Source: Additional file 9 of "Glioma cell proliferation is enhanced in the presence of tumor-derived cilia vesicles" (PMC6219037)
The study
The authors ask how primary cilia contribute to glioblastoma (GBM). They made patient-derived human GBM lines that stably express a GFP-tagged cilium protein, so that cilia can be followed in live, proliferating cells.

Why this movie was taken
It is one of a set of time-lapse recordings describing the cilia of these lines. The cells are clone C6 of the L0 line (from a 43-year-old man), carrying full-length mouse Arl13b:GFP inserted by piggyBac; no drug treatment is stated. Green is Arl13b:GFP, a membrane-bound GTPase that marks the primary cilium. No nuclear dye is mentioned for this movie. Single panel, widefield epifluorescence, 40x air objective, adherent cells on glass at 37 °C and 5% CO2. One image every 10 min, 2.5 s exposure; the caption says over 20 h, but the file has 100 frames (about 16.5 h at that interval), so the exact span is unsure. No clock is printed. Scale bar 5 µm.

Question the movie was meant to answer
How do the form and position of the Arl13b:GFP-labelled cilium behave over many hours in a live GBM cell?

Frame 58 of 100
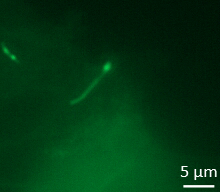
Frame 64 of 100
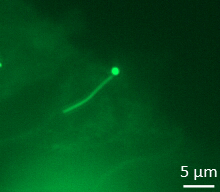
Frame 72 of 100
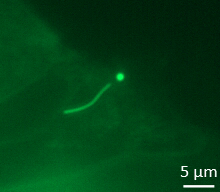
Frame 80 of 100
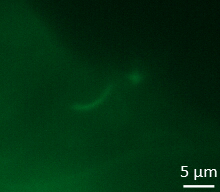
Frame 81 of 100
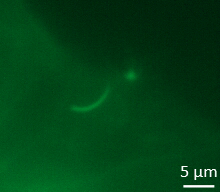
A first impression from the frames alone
The cilium appears to release its bulb, with the bulb moving outward while the facing shaft end stays put. Seen: bulb and shaft are joined in frame 68, a dark gap of about 1 µm is present in frame 71, and it reaches about 3.5 µm by frame 77. From 71 to 77 the bulb moves outward by about 2.5 µm, while the facing shaft end moves about 1 µm or less and the thin end about 1 µm. The gap therefore comes mainly from bulb displacement, not shaft retraction. Established: ciliary tips can be released by actin-dependent scission in other cells. Inference: since the bulb sits at the cell's free edge, it may have stuck to the moving margin or glass and been pulled off, a mechanical route that would not need scission machinery inside the cilium. An invisible membrane tether remains possible.

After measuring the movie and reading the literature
Tumour-cell cilium sheds its tip, which lingers nearby
In one glioblastoma cell, the bright swollen tip of the primary cilium parts from the shaft within a 10-minute interval and then stays within about 6 µm of where it was released for five hours instead of floating off; the paper already reports the tip release itself.

What cannot be tested comes first: nothing in this movie marks actin, membrane or axoneme, so neither the cause of the cut nor what holds the released bulb can be shown.

What is seen is one clear event. The bulb at the cilium's end, near the cell's free edge, is joined to the shaft in frame 68 and parted in frame 69. The gap reaches about 3.7 µm by frame 77 and does not close. From 71 to 77 the bulb moves 2.6 µm, while the facing shaft end moves 1.3 µm and the thin end 1.1 µm. The reader's observation holds.

One correction is needed. The first gap did not open through bulb movement. Between 68 and 69 the shaft end drew back about 1.3 µm while the bulb moved about 0.3 µm. Before that, the bulb-to-thin-end distance rose from 8.2 to 10.7 µm. Additional file 6, the only other event measured this way, shows the same order: growth from 13 to 18 µm, then about 6 µm of shaft recession against about 2 µm of bulb movement in one frame. That is 2 of 2. It fits tension, but fits growth followed by ordinary scission just as well.

The caption says the tip floats away. Here it does not: it strays at most 5.8 µm in about five hours, far less than a free particle should (calculated). In the other movies, 4 of 5 show a separated tip. Of those four, three stay in view for an hour or more (files 5, 6, 10), but the file 6 and file 10 bulbs are later lost, the file 5 bulb travels about 8 µm and breaks up, and the file 7 vesicle is soon lost. Retention to the end is therefore claimed for this movie alone.

The idea that the moving margin tore the bulb off gains no support. The bulb was almost still at parting, then moved mainly along the edge, and later came back; the edge trace failed after frame 72. A dim tether remains possible, because the gap signal is slightly above its flanks throughout.

The event is in the source paper: the caption names it, Fig. 3 shows others, and Figs 4-6 and Additional file 15 show related buds, tubulin-free puncta and F-actin. Tip release is also known in fibroblasts. What remains new is small: in this one case the bulb lingered, and the gap first opened from the shaft side.

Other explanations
1. Bulb stuck to the moving margin or glass and pulled off, about 12%. For: bulb near the free edge; lengthening before parting and recoil at parting, here and in file 6. Against: bulb nearly still at parting; in 71-77 it moved mainly along the margin (+2.4 µm) rather than outward (+1.05 µm); no matching margin advance, though the edge trace was unreliable after frame 72; it later returned about 3.0 µm in x and 2.2 µm in y (90-100), so not fixed to glass.
2. Still joined by a dim membrane tether, about 30% (compatible with scission of the axoneme or neck only). For: confinement; gap excess in 99-100; slight excess in most other frames. Against: no resolved strand; bulb and shaft-end steps correlate weakly (0.22 in y, 0.48 in x).
3. Focus artefact hiding the neck, under 5%. Against: bulb and shaft both sharp in 69-74.
4. Shaft retraction alone: rejected for 71-77; recession dominates 68-69.
5. A vesicle resting on the cilium rather than part of it, about 5%. Against: associated with the shaft for more than 10 h.

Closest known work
Nearest: PMC6219037 (opened), the source. Same movie and event. Left over: the bulb stays rather than floats, and the first gap is from the shaft side.
PMC8789910 (opened, passages): PIP2 synthesis makes NIH3T3 cilia swell and lose a tip vesicle, leaving a shorter cilium; its authors also reason that not all vesicles stay attached to the cell. Same form of event; differs in being induced and shown to need actin.
PMC11724091 (opened, passages): Arl13b-positive membrane separation after actin polymerisation in MEF cilia; same marker, imaged every 2 min.
PMC6699714 (opened, passages): whole-cilium shedding in IMCD3, with distal detachment in some cases; differs in losing the axoneme.
PMC3541542 (opened): commentary on adhesive, long-lasting cilium-cilium contacts; no scission described in the passages read.

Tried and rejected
Margin tracking as a test of pulling: roughly steady to frame 72, then jumps of several µm; cannot test later pulling, and shows no outward advance before.
Gap-strip intensity: no clear bridge; small positive excess in every frame tested, so a tether is not ruled out.
Step correlation of bulb and shaft: weak.
Bulb flux falls from about 10,000 to 3,300; it coincides with defocus, so not read as leakage.
File 6 tracking failed in frames 7, 26 (shaft) and from 29. File 10 track is doubtful by 39-40, and file 5 after 98, where the tracker may switch objects; file 7 tracking followed other structures after frame 10; file 13 tracking failed because no scale bar was found by the threshold, so its puncta were judged by eye only and are dropped from the count.
A check opened an unrelated paper by mistaken id; not used.

